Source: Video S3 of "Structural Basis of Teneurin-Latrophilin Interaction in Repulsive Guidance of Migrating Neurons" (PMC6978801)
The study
The authors solve structures of Teneurin-Latrophilin complexes, design mutants that block single interactions, and test what these interactions do in embryonic mouse cortical neurons.

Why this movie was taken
It is a live stripe assay. Dissociated neurons from E15.5 mouse cortex were plated on a dish coated with alternating stripes and laminin, and imaged from about 2 h after plating. Red stripes (90 µm matrix): Lphn1 Lec-Olf protein, labelled with Alexa594 antibody. Dark stripes: Lphn1 TL-FL, a double mutant made not to bind Teneurins or FLRTs. Upper left: transmitted-light-type images with stripes overlaid. Lower left: tracking in Imaris, small circles for individual cells, bigger circles for cell clusters. Upper right: tracked objects on the stripes, apparently purple on red and grey on dark. Lower right: percentage of tracked neurons on red stripes against time (h); the vertical line appears to mark the current time. One frame every 7 min; printed clock (h:min) 00:00 to 27:32. Scale bar 100 µm.

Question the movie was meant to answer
How are the neurons distributed between the two kinds of stripe, and does this change over time?

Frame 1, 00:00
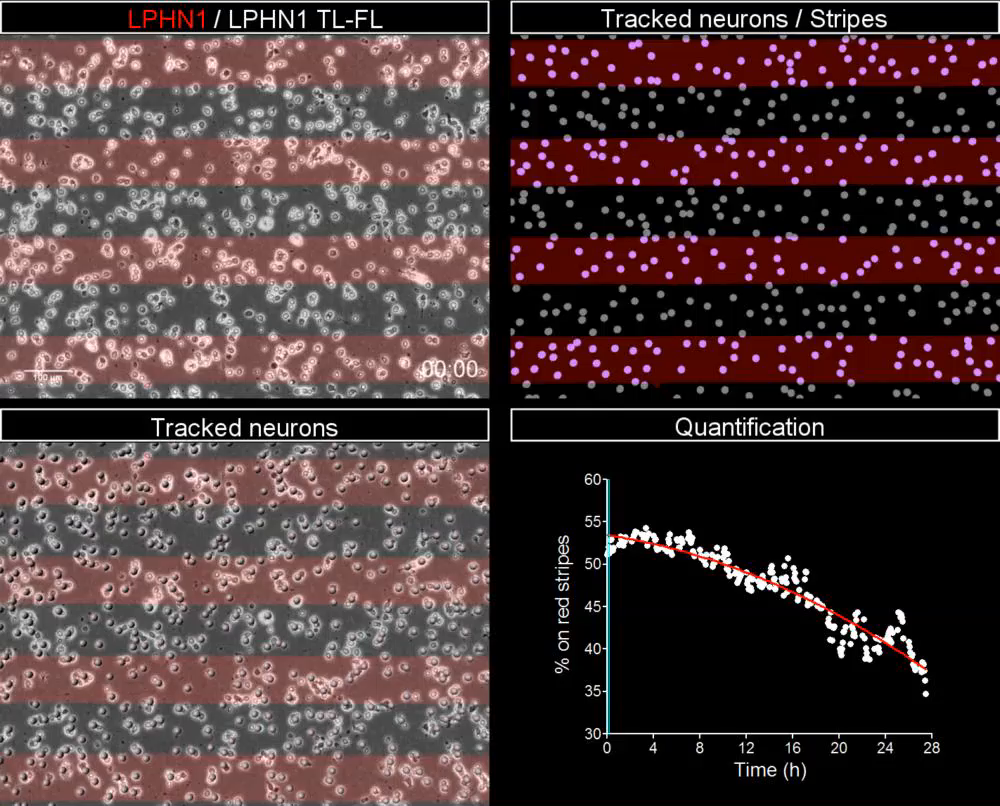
Freshly dissociated cortical neurons have settled on a surface that offers them two versions of one cue. Laminin supports attachment, probably through integrins. The alternating stripes carry either the Lec-Olf part of Lphn1 or a double mutant of it that should bind neither Teneurins nor FLRTs. In other work, the lectin domain mainly engages Teneurins and the olfactomedin domain engages FLRTs, and at E15.5 both partners are found on migrating pyramidal neurons, with a subset carrying both (PMC7527468). This Lphn1 fragment lacks the receptor's membrane and signalling parts, so any response must arise inside the neurons, through whatever binds it. Because the control stripe is mutant Lphn1, a bias between stripes would point to those two interactions rather than to protein coating in general. The binding could hold cells in place or push them away, and the assay distinguishes these by where the neurons end up.

About 2 h after plating, the neurons show no clear preference. Most are round and phase-bright with no obvious long processes, singly or in small clumps, and they lie on both stripe types. The tracked share on wild-type Lphn1 starts at about 51–53%, and wild-type stripes cover about 53–54% of this field, so the cells sit where random settling would put them. A fair no-preference level here is therefore 53–54%, not 50%. The plot already displays the whole time course, with a later decline the cells have yet to show.

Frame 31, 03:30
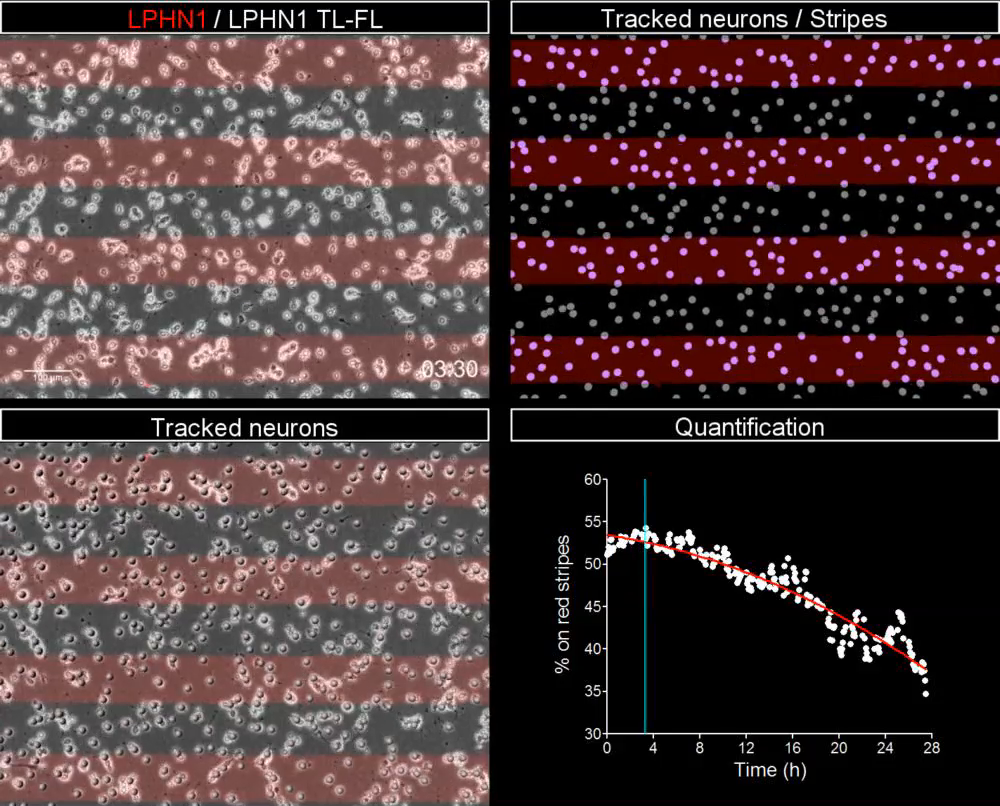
The neurons are moving and sticking to one another, but they are not yet sorting between the stripes. Over these 3.5 h, neighbouring cells draw together into tighter or elongated clumps on both wild-type and mutant Lphn1, leaving more bare substrate between them. Because this happens on both surfaces, it probably reflects general cell-cell adhesion and short-range motility on laminin rather than a response to the wild-type cue. Fine, short processes seem to be appearing beside some cells, most readily seen on the mutant stripes, which would fit early neurite outgrowth.

The tracked share on wild-type Lphn1 edges up from about 51–52% to 53–54%, close to the point-to-point scatter. That is no sign of avoidance so far, and too small to call attraction, especially as merging cells can change how many objects are counted. If binding to wild-type Lphn1 repels these neurons, it does not clear them quickly; a bias may need time for processes to extend and cells to sample both surfaces.

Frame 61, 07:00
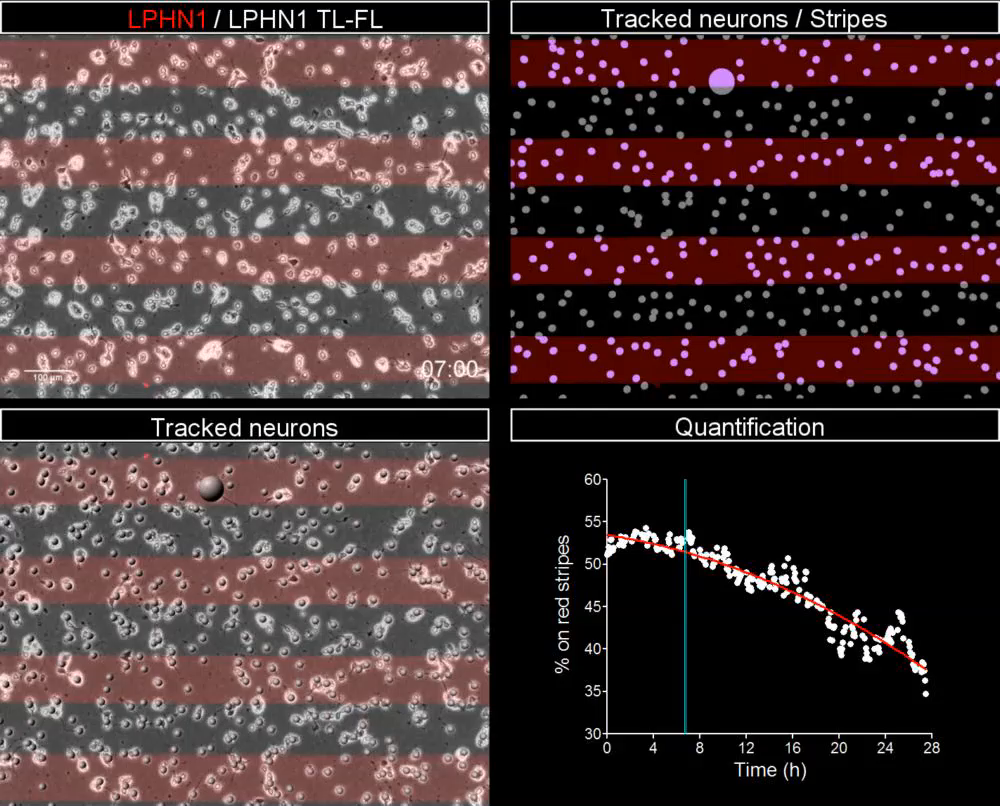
The neurons are now pulling their clumps together, but they still show no bias between wild-type and mutant Lphn1. The clearest case lies on a wild-type stripe, where a lobed chain of cells draws in step by step. It is already tracked as one cluster at 05:29, while still lobed, and between 05:15 and 07:00 its outline shrinks by about a quarter as it becomes a compact, phase-bright aggregate (the tracking panels are mirrored top to bottom). Clumps also tighten on mutant stripes, which supports the earlier reading that cell-cell adhesion and contractile tension, probably cadherins coupled to actomyosin, drive this without needing the wild-type cue. Fine processes are somewhat easier to see between cells on both surfaces.

The tracked share on wild-type Lphn1 holds at roughly 52–53%, close to the share of the field these stripes cover. The neurons are therefore motile enough to regroup locally, yet any repulsion remains too weak or too slow to move them off. Neighbours may also be anchoring one another, so later sorting could involve whole clusters rather than single cells.

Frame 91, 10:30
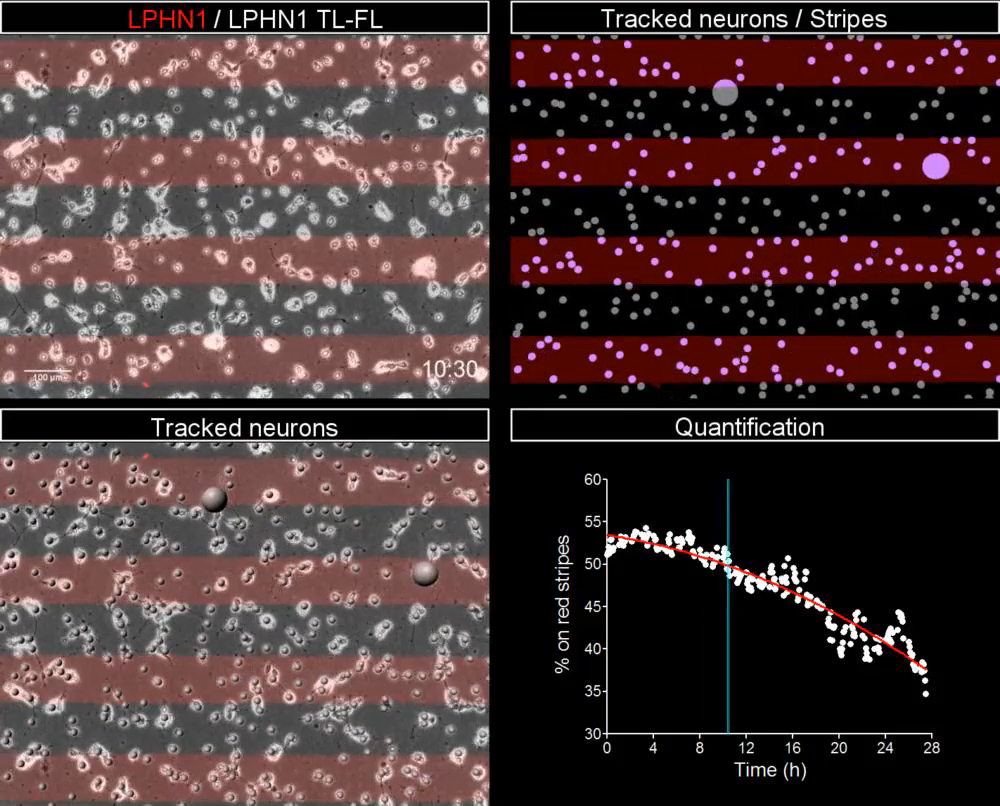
The neurons may be starting to shift off wild-type Lphn1, mostly as groups. The large aggregate that compacted on a wild-type stripe drifts to the stripe edge, its centre moving from about 30 to about 15 µm inside the border. Cells from the mutant stripe have come down to join it, so about a third of the joined mass now lies on mutant Lphn1. Fine processes link the two, so traction through these contacts may be drawing it across; weaker grip or repulsion on wild-type Lphn1 could add to this. One aggregate cannot separate these causes. The tracked-objects panel already places it across the border, but that panel lays mirrored cell positions over unmirrored stripes, shifting borders by about 27 µm, so the cells on their own stripes are the better guide.

A second chain on wild-type Lphn1 is tracked as one cluster by 09:34 but stays there, so compaction alone does not make cells leave. On a mutant stripe, neurons gather into a branched group with a flat side along the border, which hints at edge sensing. Longer processes now cross stripe borders, so wild-type Lphn1 does not block outgrowth outright.

The tracked share slips from about 52–53% to 49–50%, still a small decline.

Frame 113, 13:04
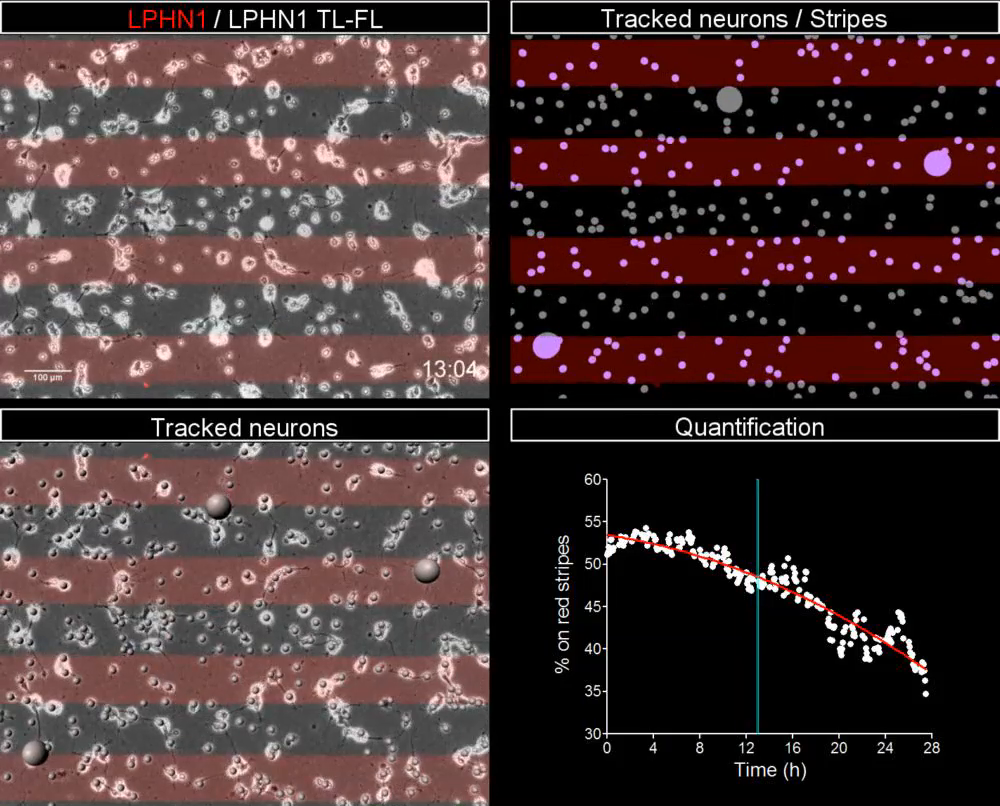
The neurons' drift toward mutant Lphn1 continues, still slowly and with groups showing it most clearly. The aggregate at the stripe edge now straddles the border, and cells from the mutant stripe keep joining it, forming an elongated arm on that side. About three-quarters of the joined mass lies on mutant Lphn1, but part of that comes from these recruits rather than from cells crossing. Its steady advance fits traction through cell contacts and processes, perhaps helped by weaker grip on wild-type Lphn1.

By about 11:47 another group, right at the edge of a wild-type stripe, has compacted enough to be tracked as one cluster, and it has a long process extending into the neighbouring mutant stripe. Such a process may let cells sample and pull on the other surface before their somata move. The aggregate deeper inside a wild-type stripe barely shifts, and a branched chain still spans both surfaces, so wild-type Lphn1 is not expelling cells outright.

The tracked share falls from about 49–50% to 47–48%, now below both its start and the 53–54% of the field that wild-type stripes cover. The area occupied by phase-bright cells agrees in direction, with about 50% of it on wild-type Lphn1.

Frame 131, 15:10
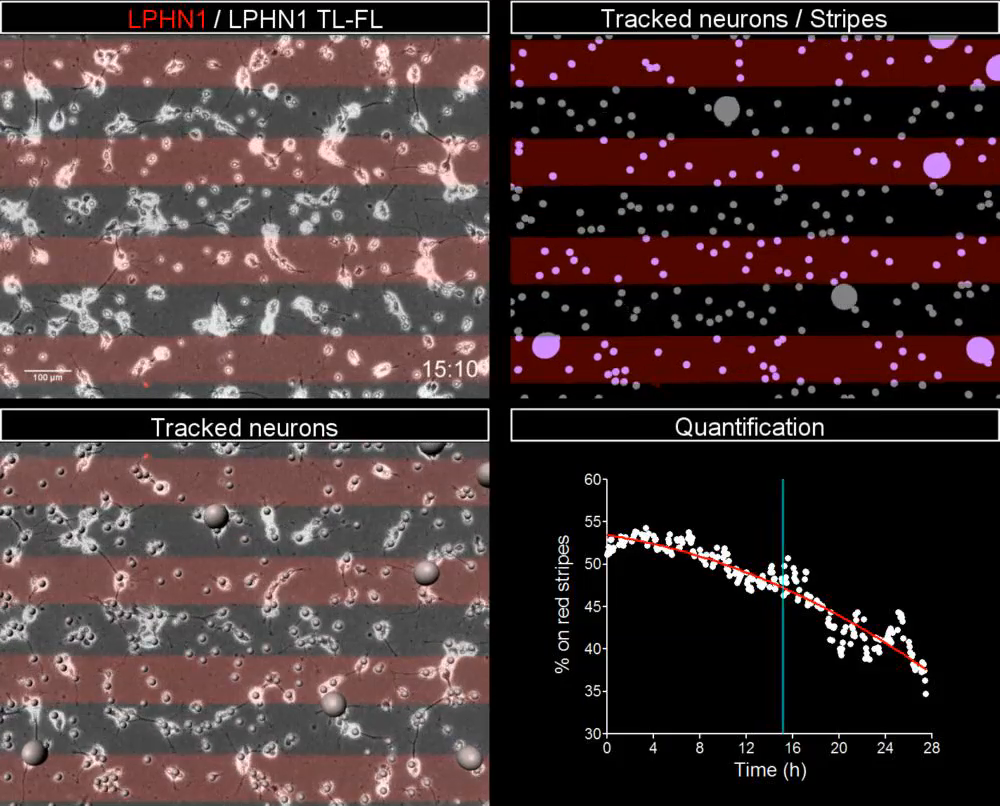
The neurons continue to sort group by group, and another small group crosses. It is a compact, rounded clump about 30 µm across, too large for a single soma, that formed earlier from an elongated group on wild-type Lphn1. It sits on the stripe edge, linked by a thick process to an elongated partner on the neighbouring mutant stripe. The gap closes over about an hour, leaving an elongated pair wholly on mutant Lphn1 at 15:10. This fits the suggested sequence of contact, then traction, then soma movement, probably with actomyosin pulling along the process. The nearby border-straddling aggregate also completes its move, and now sits on the mutant side with a flattened edge along the boundary.

Traction works the other way too: a compact group on a mutant stripe is drawn to the border and joins a curved chain on wild-type Lphn1. Cell-cell pulling therefore does not itself set direction; any bias must come from how the surfaces differ.

The tracked share scatters around 46–50% with no clear trend. Its plateau is partly misleading, because the offset stripes had already scored the straddling aggregate as mutant-side. By phase-bright cell area, the wild-type share slips from about 50% to 46–47%.

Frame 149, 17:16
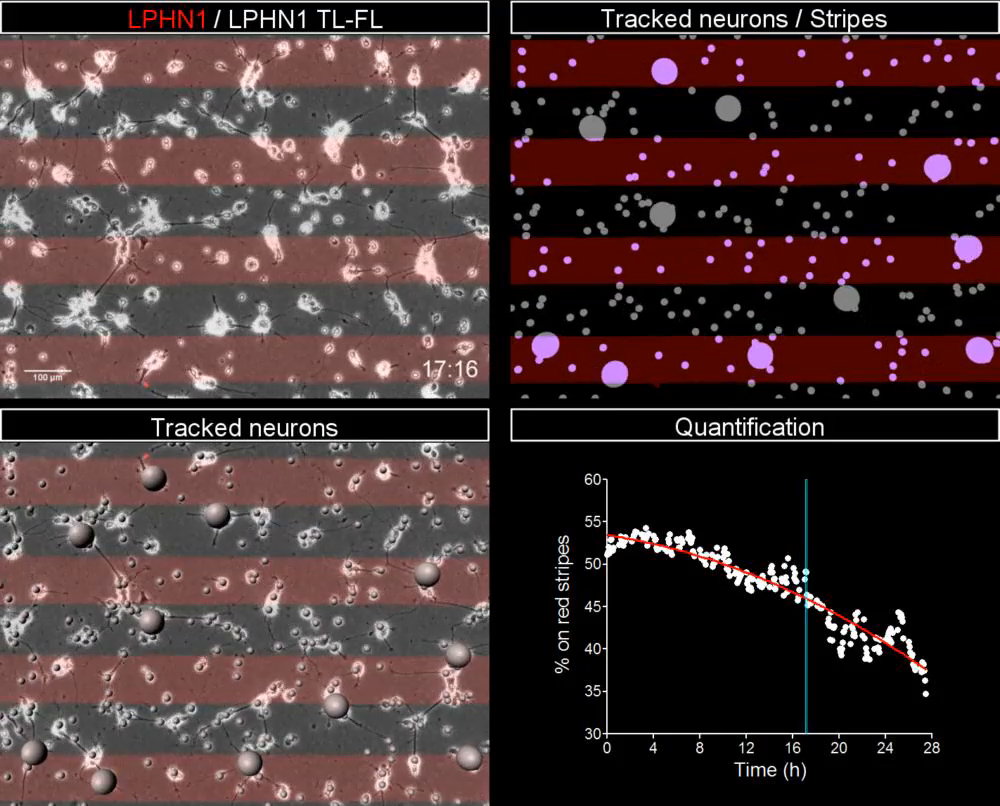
The neurons are now mostly condensing rather than sorting. The branched group on a mutant stripe tightens into a dense aggregate with radiating processes, while cells on the neighbouring wild-type stripe stretch into a chain leading to it. The curved chain on wild-type Lphn1 shortens toward the border rather than into its own stripe. Both fit processes and cell contacts under actomyosin tension, with the clump slipping toward its firmer anchorage, though repulsion would look similar.

Border groups do not all go the same way. Another aggregate that curved over a border draws in from both ends and remains astride it, with roughly half its mass on each surface: its mutant-side cells are pulled toward the border as much as its wild-type-side cells are. Several other aggregates, including the large one deep in a wild-type stripe, stay and compact there, so strong cohesion may hold cells against any bias.

The tracked share briefly touches 50% before falling to about 46%. By phase-bright cell area the wild-type share is flat at about 46–47%, so this interval shows little net transfer. On the stripes beneath the cells, newly marked clusters arise about equally on the two surfaces.

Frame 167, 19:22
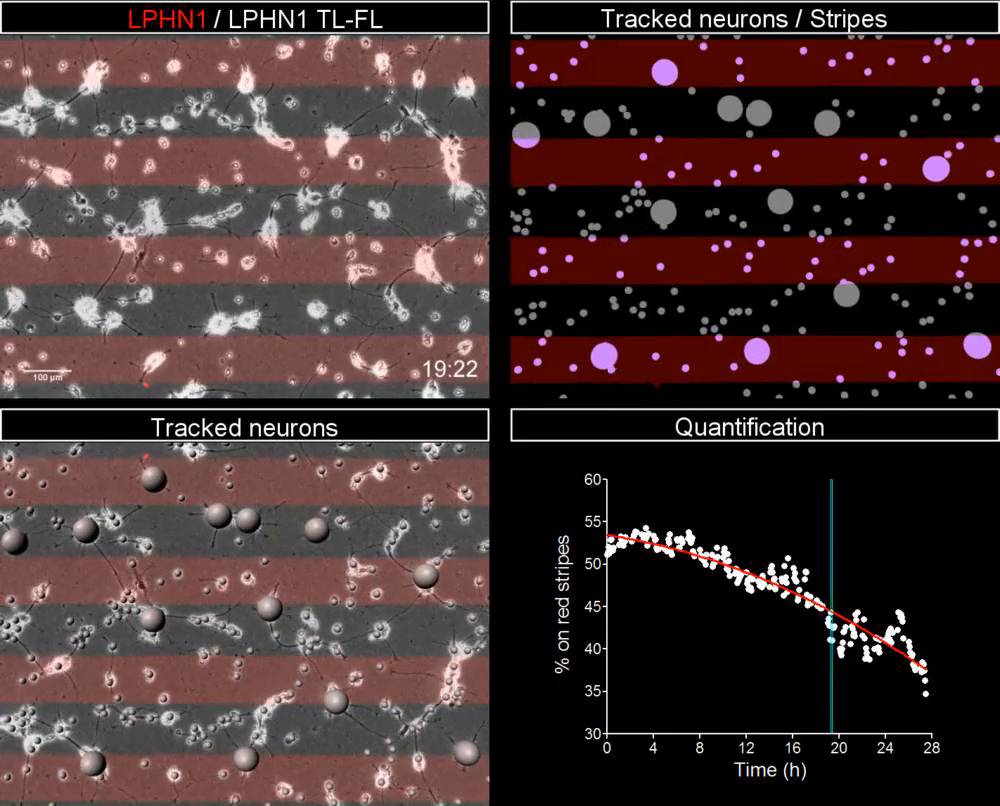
The neurons are now leaving wild-type Lphn1 more clearly. An elongated aggregate that lay mostly on a wild-type stripe shortens and is tracked as a cluster from 17:23, while still on the border. By 19:22 about two-thirds of it lies on mutant Lphn1, and it tapers into a long process crossing the mutant stripe ahead of it. A second border-spanning aggregate also retracts to the mutant side, and a third moves toward its stripe edge. This fits leading processes gripping the mutant surface while actomyosin pulls the somata, with either repulsion or weaker grip behind.

One aggregate goes the other way: the one astride a border contracts onto its wild-type end, which then holds about two-thirds of it. On a mutant stripe, two neighbouring clumps draw closer, so cohesion keeps building there too, and the large aggregate deep inside a wild-type stripe stays put.

The tracked share falls from about 46% to roughly 41–44%. Clusters newly marked on mutant Lphn1 add to this, because the plotted values fit best if each cluster counts as several cells. Phase-bright cell area supports a real but smaller shift, from about 47% to 44% on wild-type Lphn1.

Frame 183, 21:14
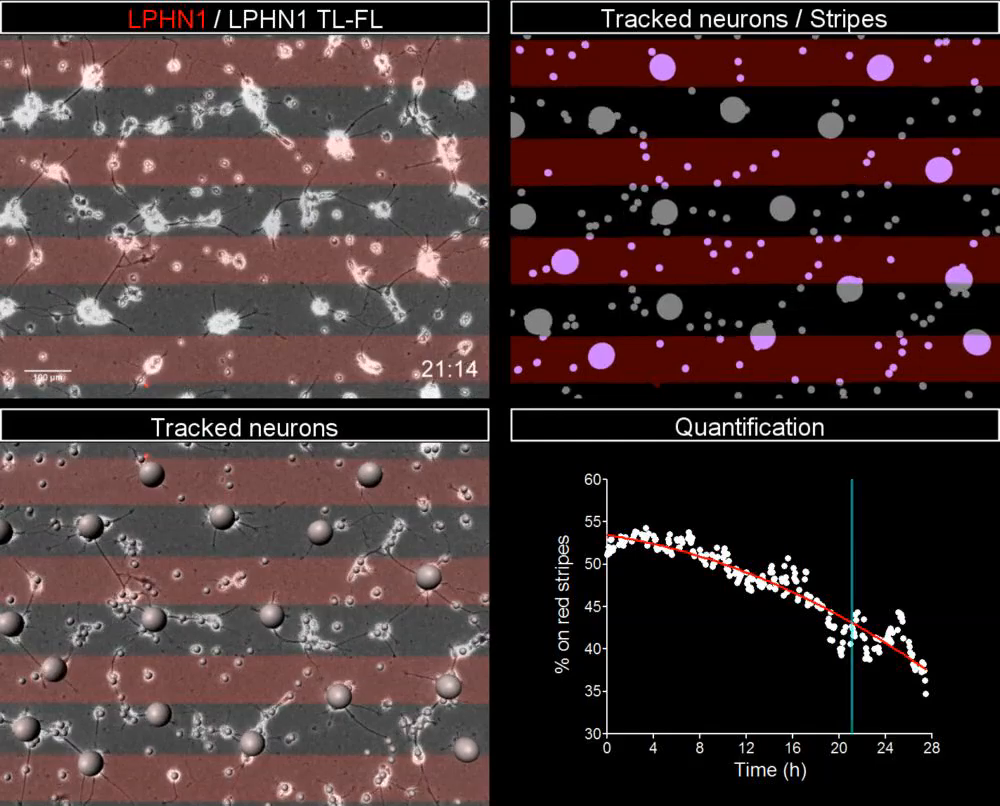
The neurons are fusing into fewer, denser aggregates, and another group is leaving wild-type Lphn1. An aggregate near the edge of a wild-type stripe stays put at first. By about 20:39 it has joined a clump on the adjacent mutant stripe, and it then shifts across the border, stretching into a chain that crosses the mutant stripe. Movement that follows joining up fits traction through cell contacts, probably by actomyosin, with the surface difference biasing which end gives way.

The same mechanism also pulls the other way. The aggregate astride another border makes contact with a small group deeper in the wild-type stripe, absorbs it by about 21:00, and ends with about four-fifths of its mass on wild-type Lphn1. Where the joining partner sits therefore seems to matter as much as the surface.

Two neighbouring clumps on a mutant stripe are tracked as one from about 19:50 and share a single outline by 20:39, and newly tracked clusters appear on both surfaces. Cohesion therefore needs neither surface in particular, and the large aggregate deep in a wild-type stripe still holds its place.

The tracked share dips to about 39–40%, then returns to roughly 41–43%. With fewer objects, each merger probably sways it more, so this rebound is not convincing re-entry.

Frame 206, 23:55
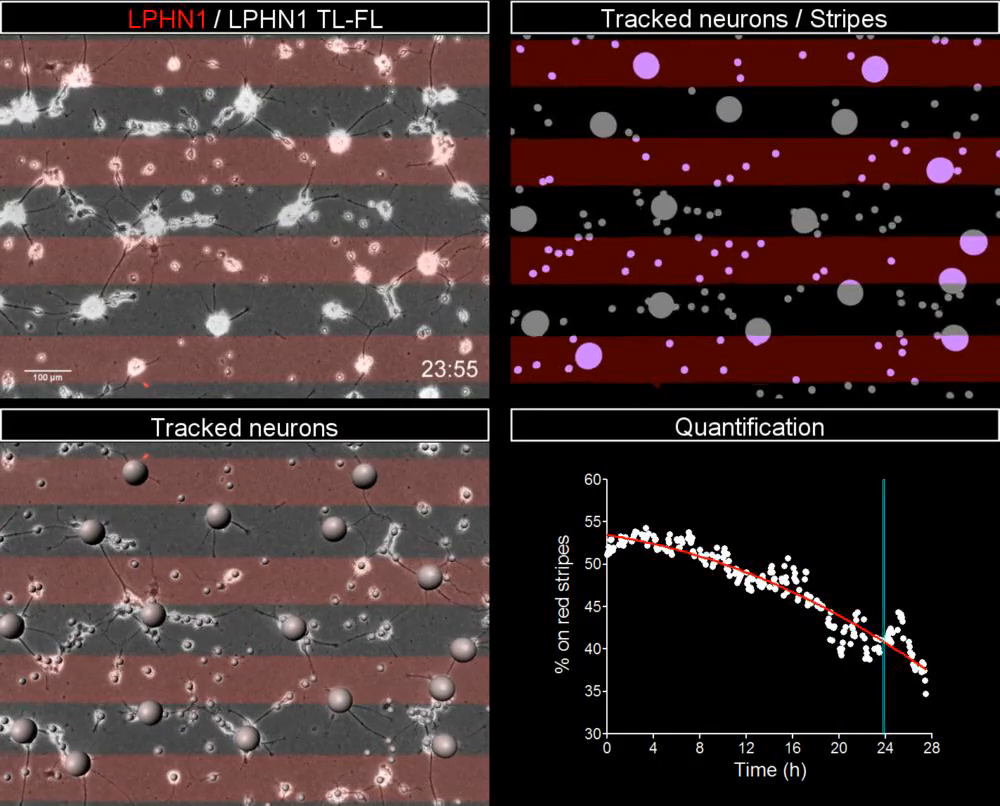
The neurons are drawing their groups tighter, and the group that had begun to leave wild-type Lphn1 completes its move. The aggregate that had stretched from a wild-type stripe across the mutant stripe shortens steadily, and its main body ends compact on the mutant side, about 35 µm from the border. Its extended arm had reached mutant Lphn1 first, so this again fits traction along contacts and processes, probably by actomyosin, with the rear slipping or being repelled.

Two neighbouring groups on a mutant stripe also draw together. The second is tracked as a cluster by about 22:45, and the two are one elongated aggregate by 23:27. Beside them, a lone round cell appears to divide: it is round at 23:13, shows two cores at 23:20, pinches into a dumbbell at 23:27 and is two separate cells by 23:41. If so, the culture still contains dividing cells, probably cortical progenitors, and not every tracked cell is a postmitotic neuron.

Several compact aggregates still hold their places on wild-type Lphn1, so the bias remains incomplete. The tracked share rises to about 44%, dips to 39%, and ends near 41%. Phase-bright cell area agrees, with about 41% of it on wild-type Lphn1.

